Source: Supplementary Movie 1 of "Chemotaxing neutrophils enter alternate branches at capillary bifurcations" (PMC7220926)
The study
The authors film neutrophils moving through branching capillaries in living mice, and human neutrophils in branching microfluidic channels, to learn how cells arriving close together move through forks.

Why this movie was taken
It is the in vivo liver part. In anaesthetised adult mice, a single focal injury was made on the liver surface with a heated needle (sterile inflammation), and the exposed liver was filmed. Methods describe spinning-disk confocal intravital microscopy for liver; a figure legend says multiphoton. Vessels were labelled with PE-anti-PECAM-1 and neutrophils with APC-anti-Ly6G. The display colours are not stated; orange-red is probably vessels and blue probably neutrophils. The file opens with a title card, "Section #1-6 mouse liver", so several sections are expected (4 mice in total). Yellow dashed squares mark locations where pairs of neutrophils arrive at capillary bifurcations. A clock is printed at top right, partly illegible in the last frame; the frame interval is not stated. The white scale bar has no stated length.

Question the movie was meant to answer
When two neutrophils reach a capillary bifurcation one after the other, which branch does each one take?

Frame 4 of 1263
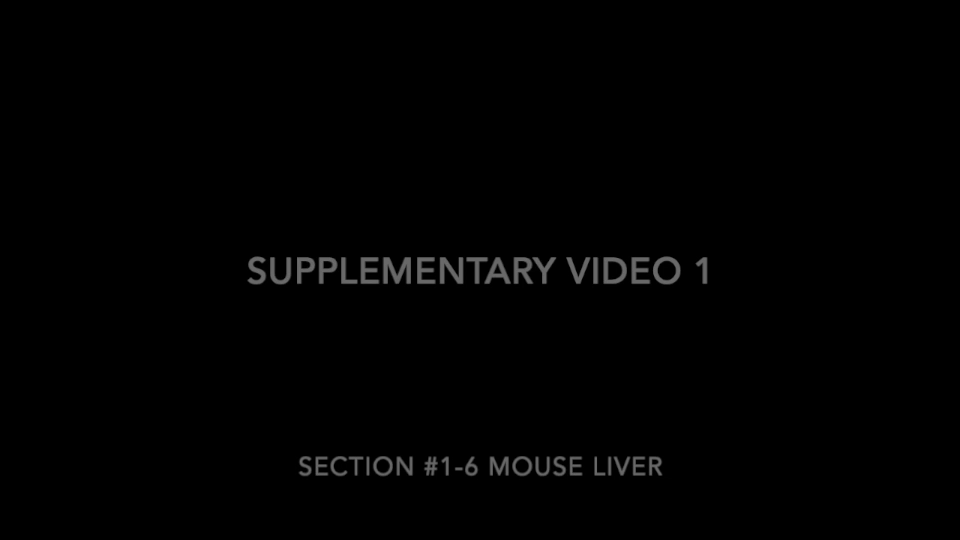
The system is the liver's microcirculation in a living mouse as it responds to a sterile burn. Blood percolates through sinusoids, narrow branching capillaries lined by thin, fenestrated endothelium and running between plates of hepatocytes. In earlier work on this kind of injury, dying cells release ATP and other danger signals, nearby endothelium and resident macrophages become activated, and neutrophils adhere inside the sinusoids and crawl toward the damage, guided by chemokines on the vessel wall and, close to the wound, by formyl peptides from mitochondria. Much of that journey is intravascular, so a neutrophil nearly as wide as its vessel must choose a branch at each fork. Anti-PECAM-1 outlines the endothelium and anti-Ly6G marks the neutrophils.

The experiment asks whether those choices are independent. A leading cell could plug its branch and raise its hydraulic resistance, or deplete or distort the local attractant, pushing the follower into the other branch; alternatively, it could leave or secrete cues, such as LTB4, that draw the follower along behind it.

The tissue's state cannot yet be read: this frame holds only the title card announcing liver sections 1–6, with no vessel or neutrophil in view, so recruitment and branch choice remain open.

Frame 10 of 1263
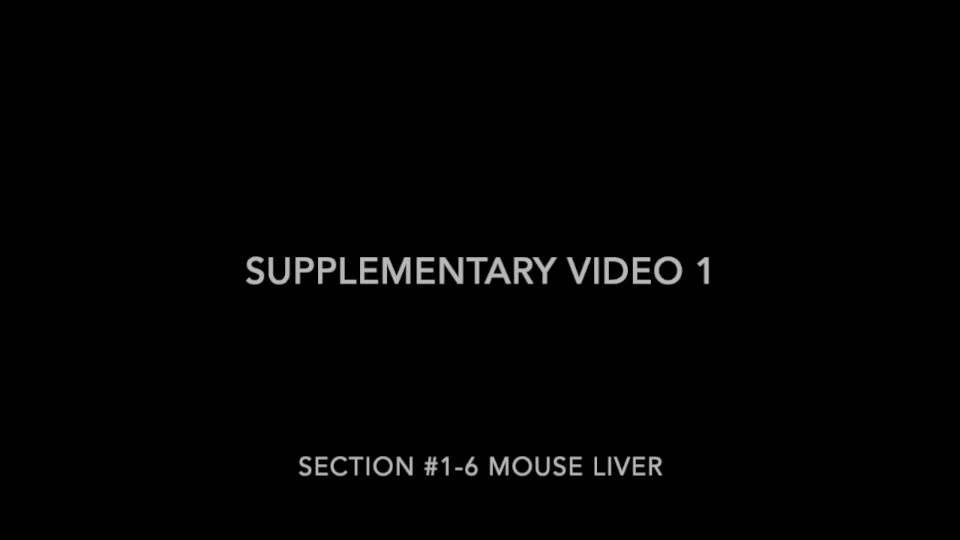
The liver has still not come into view: only the title card is showing, so no sinusoid or Ly6G-labelled neutrophil can be followed, and this interval says nothing about recruitment or branch choice. No biological time can be assigned to it either, because the tissue clock has not appeared.

When the vessels do appear, the informative event will be a pair of neutrophils entering the same fork in close succession. If each cell simply follows a shared chemokine gradient or the easier path, followers should tend to repeat the leader's choice; if the leader's body or its uptake of attractant makes its branch less favourable, followers should tend to take the other one. A single pair cannot separate these from chance, so agreement across the sections will matter.

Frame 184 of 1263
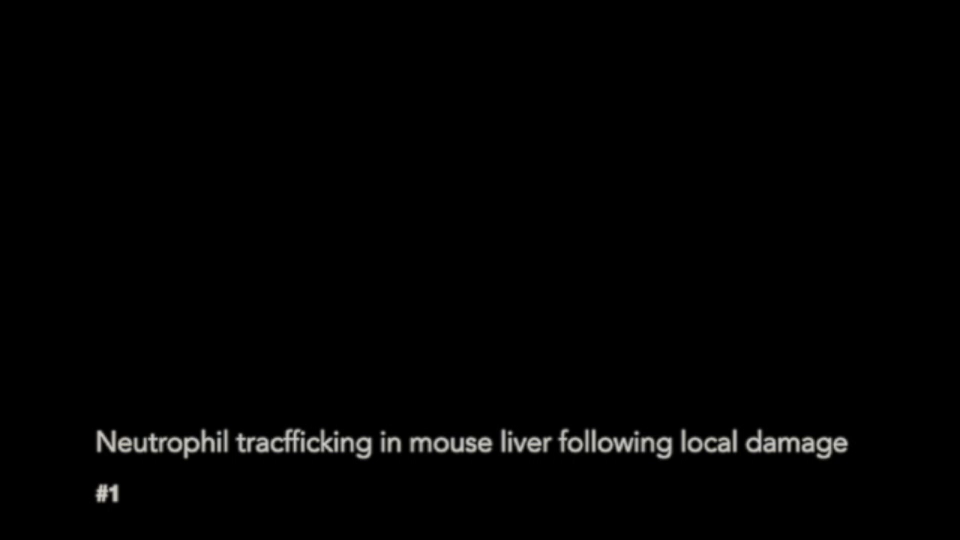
The liver tissue is still not in view, so neither its sinusoids nor its neutrophils can be followed yet; a second card now introduces section 1 as neutrophil trafficking after local damage. That wording ties the coming sequence to the response to the burn rather than to resting surveillance, but it gives neither the time since injury nor the distance from it.

Both will matter for reading the cells. In earlier work on focal liver burns, neutrophils begin adhering within the first hour or so and keep accumulating for several hours, and their crawling is most directed in the sinusoids nearer the wound. If section 1 lies within that zone, neutrophils should probably share a general heading, and a follower that departs from its leader's branch would be more telling than it would be among cells wandering at random.

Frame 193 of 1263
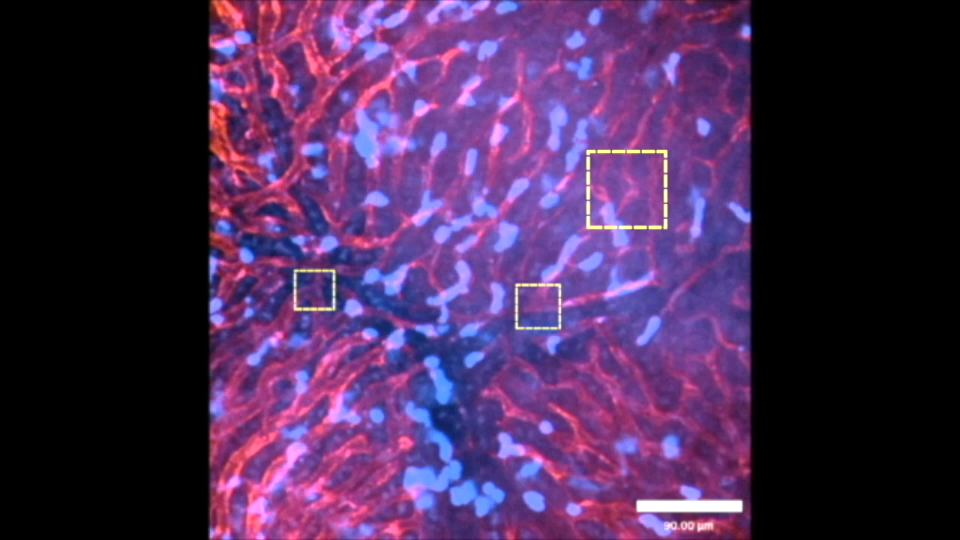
The liver is already well into recruitment: on the order of a hundred Ly6G-labelled neutrophils occupy a field about 0.45 mm across (the scale bar reads 90 µm), far more than a resting liver usually holds. Many are elongated along the PECAM-1-outlined sinusoids, some two or three times longer than wide, as expected of cells squeezed into vessels about their own width. That confinement is what could let one neutrophil affect the path open to the next.

Rounder neutrophils cluster beside a branching, PECAM-1-poor zone on which several sinusoids seem to converge. This is probably a larger venule or portal tract, where cells are less confined, but damaged tissue that has lost its endothelial signal is also possible, so the wound cannot yet be placed.

At one marked fork an elongated neutrophil lies at the edge; the other two forks hold no clear cell yet. With a single view of the tissue, neither crawling direction nor branch choice can be read.

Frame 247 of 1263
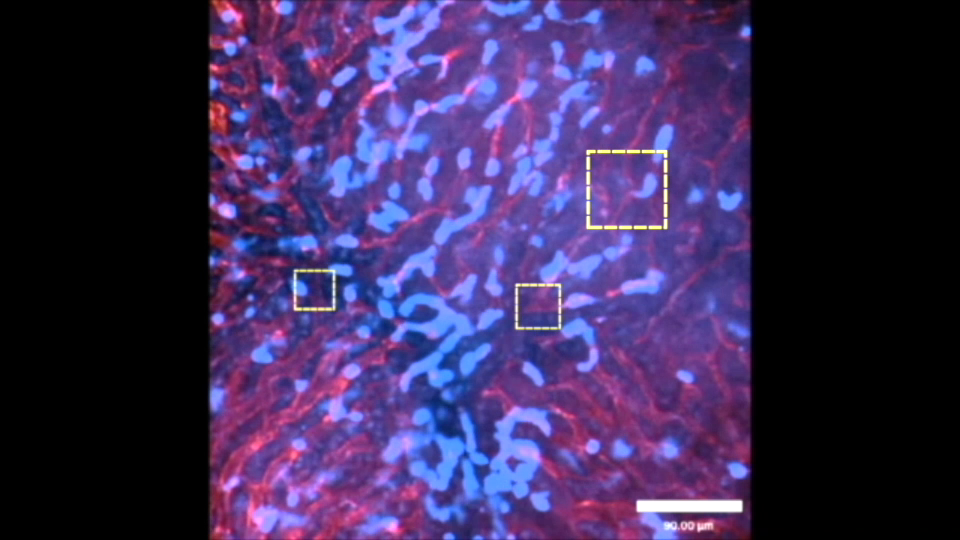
Neutrophils are massing around the branching, PECAM-1-poor zone: the area covered by Ly6G signal in the field grows by roughly three quarters, scattered cells there have become touching chains and clumps, and many are now elongated rather than round. Neighbours change position and shape throughout, so this is active crawling more than passive trapping. Continued arrivals and local retention probably both contribute, perhaps reinforced by relay signals such as LTB4, which drives neutrophil clustering in other injuries. The build-up still fits either a vessel or damaged tissue.

All three marked forks now carry neutrophil pairs that part. At the fork farthest from the zone, a neutrophil enters from the side nearer the zone and takes one arm; the next, close behind, takes the other; a third then follows the second into that arm. At the central fork, two cells crawl in file toward the zone; the leader goes straight on to the crowd and the follower turns into the side branch. At the fork beside the zone, a two-lobed body separates into two cells in different branches, so neither clearly leads. This fits a leader making its branch less favourable, but three chosen forks cannot exclude chance, and the third cell shows that an occupied arm can be reused.

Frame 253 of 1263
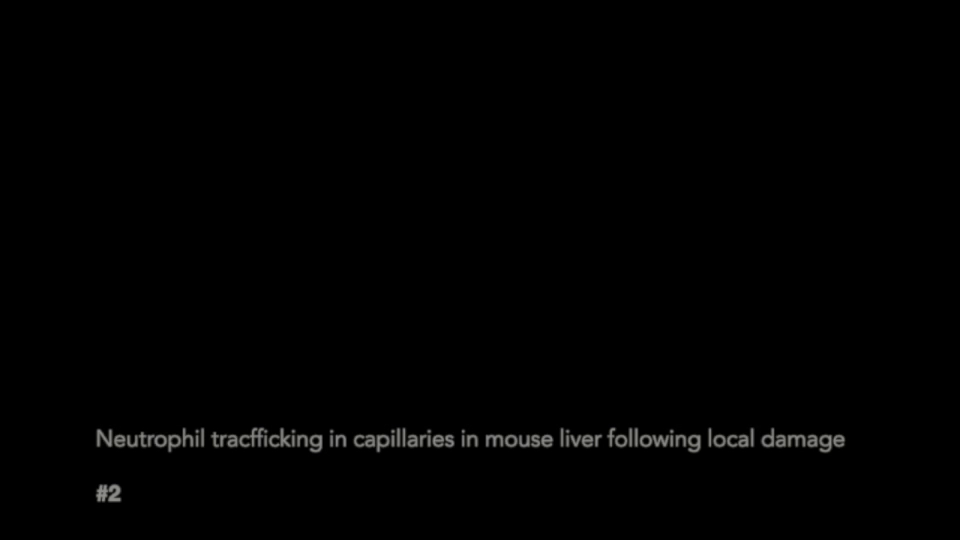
The liver is out of view: section 1 has ended and a card introduces section 2, again after local damage, so no neutrophil makes a branch choice in this interval. When last seen, section 1's neutrophils were still densely clustered around the PECAM-1-poor zone, with no sign of dispersal, so that recruitment had not visibly begun to resolve.

Section 1's partings do not need neutrophils to sense each other. Sinusoids wind and interconnect, so cells tracking one source can reach it by either arm of a fork, and the crowd itself could draw them from several sides.

Section 2 should be read as a fresh site, possibly at a different time or distance from its burn, so its cell density cannot be treated as a continuation. With six sections from at most four mice, some probably share an animal, so agreement between sections would not always be independent evidence that a leader influences its follower.

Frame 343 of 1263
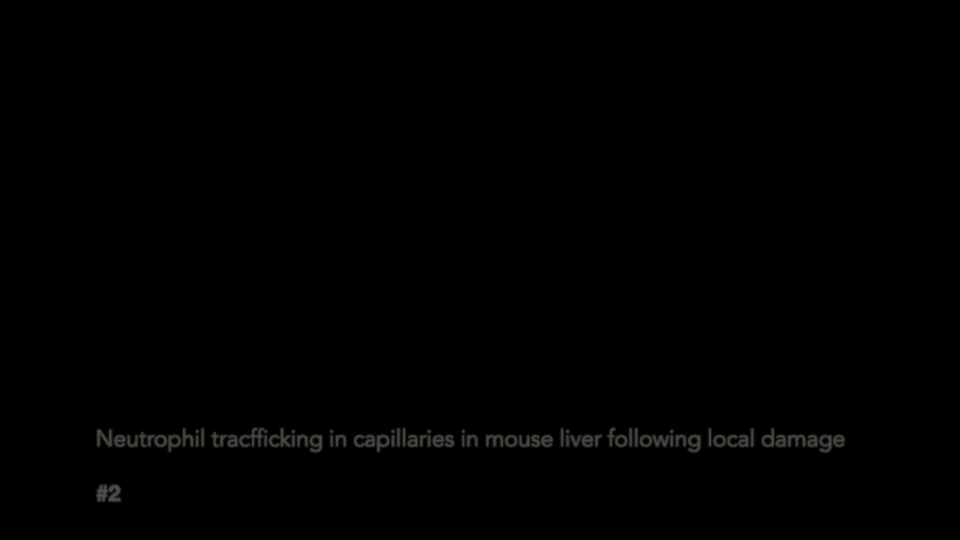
The liver remains out of view, with only the section 2 card showing, so no sinusoid or neutrophil can be followed and the interval says nothing about recruitment or branch choice.

When section 2 appears, the gap between a leader and its follower will be worth watching. In other intravital work, neutrophils crawl through liver sinusoids at roughly 5–10 µm per minute, so a leader one or two body lengths long probably stays in or just beyond a fork for a few minutes. If it acts by plugging its branch, its influence should weaken once it moves out or no longer fills the vessel. Depleted attractant or a secreted cue could outlast its passage, depending on how fast blood flow and diffusion restore or clear the signal. Closely spaced pairs should therefore be the most informative.

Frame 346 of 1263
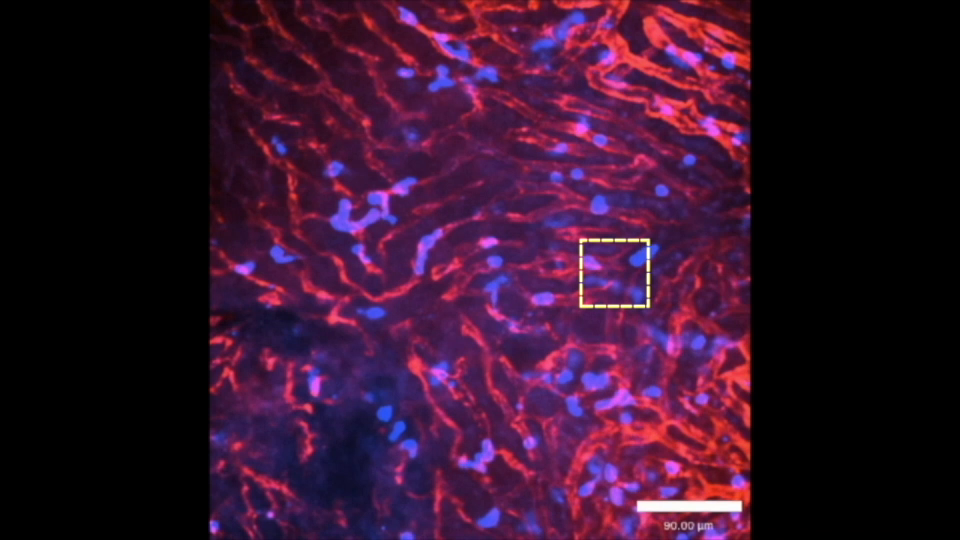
At this second site the liver is again in active recruitment: several dozen Ly6G-labelled neutrophils are spread through a field about 0.46 mm across, fewer than in section 1 and without one dominant cluster. Most lie singly along sinusoids, several stretched into rods or curves that follow the vessel wall, but a few touch in short chains. Those contacts could reflect following, or one cell stalling behind another.

PECAM-1 is broken into short segments around a dark patch where only a few neutrophils lie. This could be burned tissue that has lost endothelium, with recruitment still at an early stage, but poor antibody delivery or tissue lying out of focus would look similar.

At the single marked fork, one elongated neutrophil straddles an edge, another sits on the opposite side, and fainter cells probably lie deeper. With no earlier view of this site, neither leader nor follower can be assigned.

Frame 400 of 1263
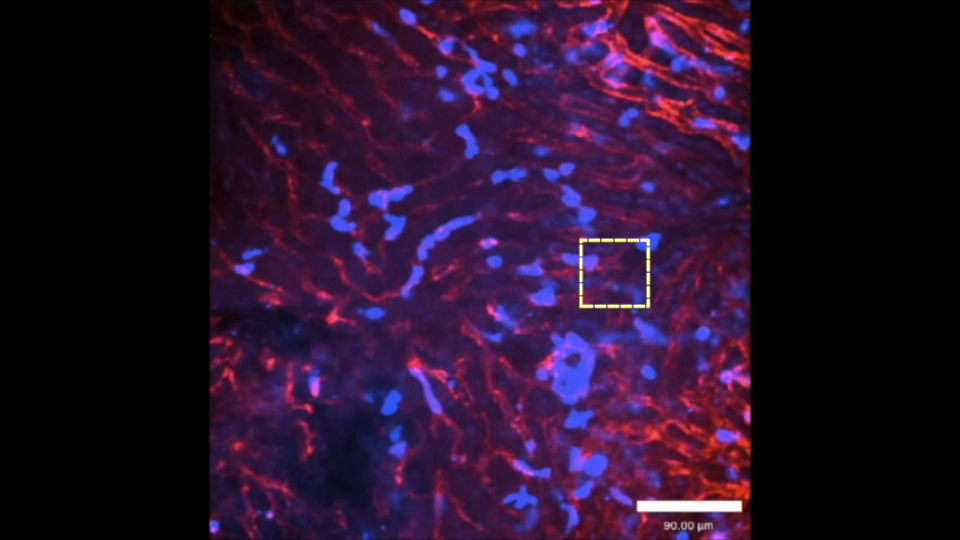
Neutrophils here are sorting at a fork while others gather into local clusters. At the marked bifurcation, a forked neutrophil profile, either one cell probing both branches or two in contact, becomes two rounded cells side by side; the pair then splits into separate, roughly parallel sinusoids. This fits the first cell making its branch less favourable, by plugging or by depleting attractant, but chance could produce it too. Which cell led is unclear.

Below the fork, scattered neutrophils quickly converge into a ring about 40 by 60 µm around unlabelled cores, and the ring then persists. This resembles swarming around dying cells, as LTB4 relay produces in other injuries, though neutrophils packed in sinusoids around hepatocytes would look similar. A curved file elsewhere shows that neighbours can also share one vessel.

The PECAM-1-poor patch gains few cells, which weakens my guess that it is the main target. Widespread PECAM-1 dimming probably reflects bleaching or focus drift, not endothelial loss.

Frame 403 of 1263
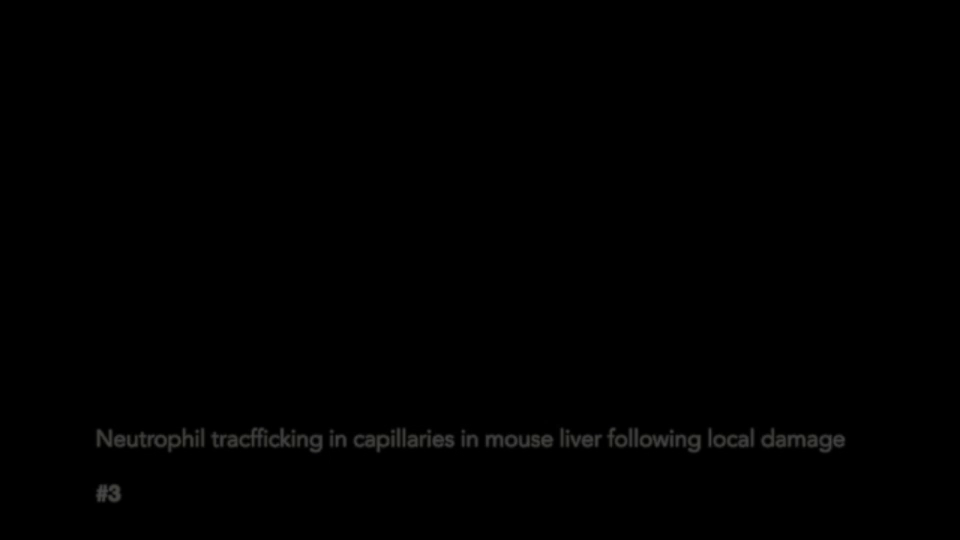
The liver is out of view again: section 2 has ended and a card introduces section 3, also after local damage, so no neutrophil can be followed through a fork here. When last seen, section 2's neutrophils still held their ring around unlabelled cores while others lay singly or in short files along sinusoids. Local gathering and dispersed trafficking therefore coexisted to the end of that sequence.

That matters for reading branch choice. A cluster releasing attractant could bias every nearby cell toward the same branch, so followers might copy leaders without sensing them at all. A split between branches is harder to explain that way, but section 2's pair had no clear arrival order, so it shows divergence and not a follower's response to a leader. Section 3 will be more informative if one neutrophil visibly commits to a branch before the next reaches the fork.

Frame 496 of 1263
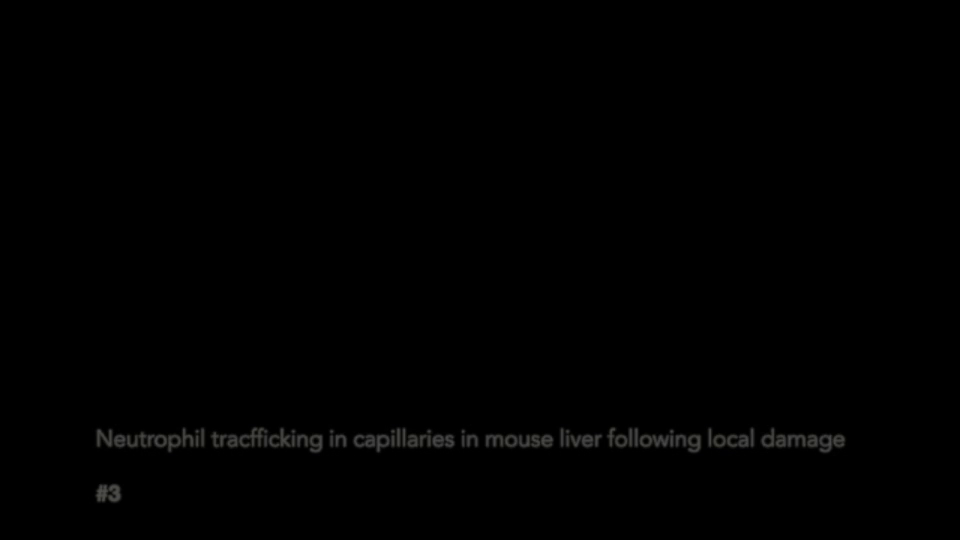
The liver stays out of view throughout, with only the section 3 card showing, so no neutrophil can be followed and nothing can be added about recruitment or branch choice.

When section 3 appears, the fork's own geometry will need weighing alongside the cells. Sinusoids differ in width and blood flow, and a neutrophil squeezing into a fork probably tends toward the branch that resists it least. Where one branch is clearly wider, successive cells should share it even without sensing each other, so a follower that turns into the narrower one would be stronger evidence of a leader's influence. Where the branches are nearly equal, even a small added resistance or local loss of attractant behind the leader could tip the follower's choice. Kupffer cells, which sit inside sinusoids and are unlabelled here, could also narrow a branch unseen.

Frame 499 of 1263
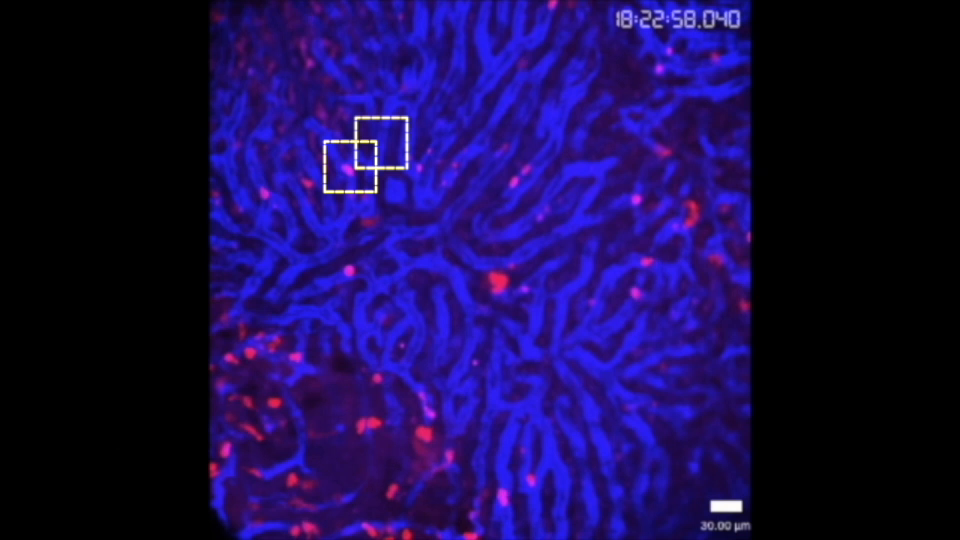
Section 3 shows neutrophil recruitment weighted toward one region. Several dozen Ly6G-labelled cells are spread over a field about 0.5 mm across, and they are densest where the PECAM-1 network gives way to large unlabelled patches crossed by a few thin, curved vessels. That region is a good candidate for burned tissue that has lost its sinusoids and is now a target for neutrophils, unlike the sparsely occupied patch in section 2. A larger vessel or poor antibody delivery could look similar.

Elsewhere the sinusoids are continuous and in places converge, probably toward a central venule. Most neutrophils there sit singly, many compact rather than stretched.

The two marked forks overlap, roughly 200 µm from the crowded region, so one pair of cells might face two choices in succession. A slightly elongated neutrophil already occupies one fork while the other holds no clear cell. Without motion, it cannot yet be called a leader.

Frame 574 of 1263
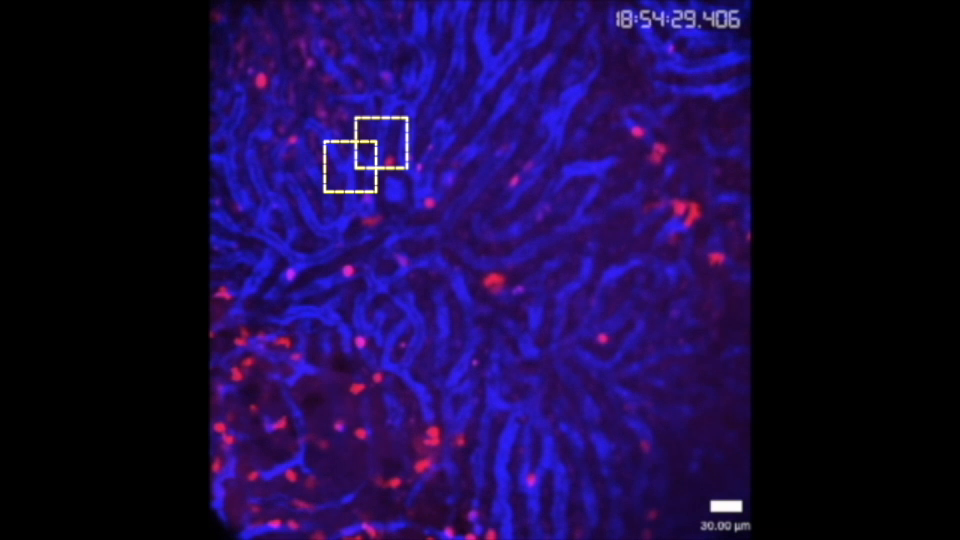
Over these 31 minutes neutrophils fall into two modes: transit through intact sinusoids and retention in the PECAM-1-poor region. That region stays crowded while its cells keep changing position, mostly without aligning to labelled vessels. This strengthens the case for a damaged target that holds neutrophils, probably through local attractant, though a larger vessel remains possible.

In a sinusoid feeding the probable central venule, what looks like one neutrophil advances toward the convergence at about 5–6 µm per minute, a crawling pace rather than carriage by blood. Another occupies that sinusoid later, while a neighbour in a nearby sinusoid barely moves for the whole interval, so local adhesion or obstruction may vary between adjacent vessels.

At one marked fork two neutrophils come close together around 18:28. The leader is in one arm by 18:29; the follower, still at the fork then, is gone 75 seconds later without showing in that arm, where the leader lingers. It may have taken the other arm, been swept off by blood or left focus, so its choice is not seen. About six minutes after the leader, another neutrophil takes the same arm, so any bar to it had passed. Dimming PECAM-1 away from the crowded region probably reflects focus drift or bleaching.

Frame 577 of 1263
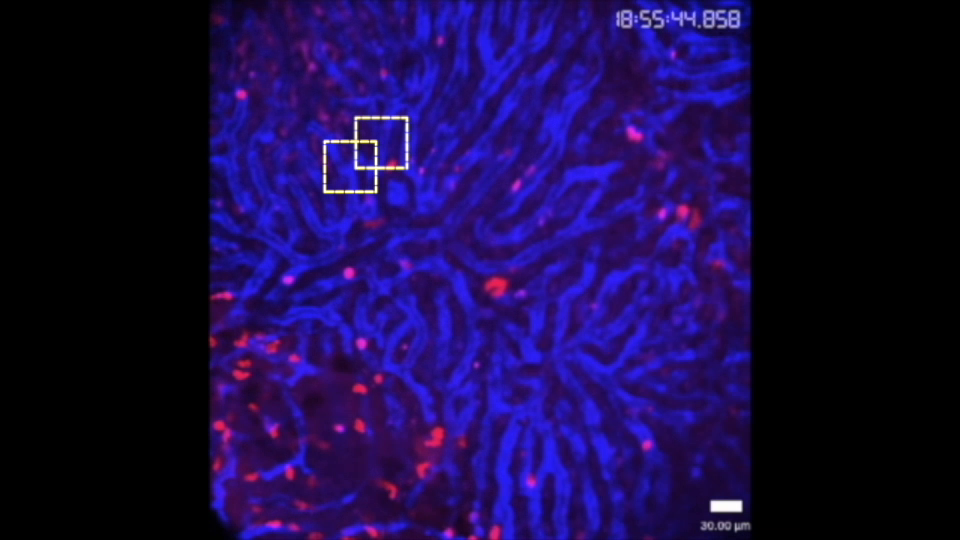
Over these 75 seconds most neutrophils in section 3 hold their positions, consistent with cells adhering or crawling slowly rather than being carried by blood. In the PECAM-1-poor region they shift by no more than about a cell length and the crowd neither grows nor disperses, so retention there continues. The large Ly6G-positive cell or cell pair near the probable central venule also stays put.

PECAM-1 sharpens again around the converging sinusoids, so the earlier dimming there was mainly focus drift, not bleaching or loss of endothelium. Because the focal plane changed, the neutrophil that disappears from a sinusoid feeding that convergence may have detached, moved on, or simply gone out of focus; likewise, a cell that brightens nearby need not be a new arrival.

At the marked forks, one neutrophil remains at the edge without clearly entering a branch, so no leader–follower choice occurs here.

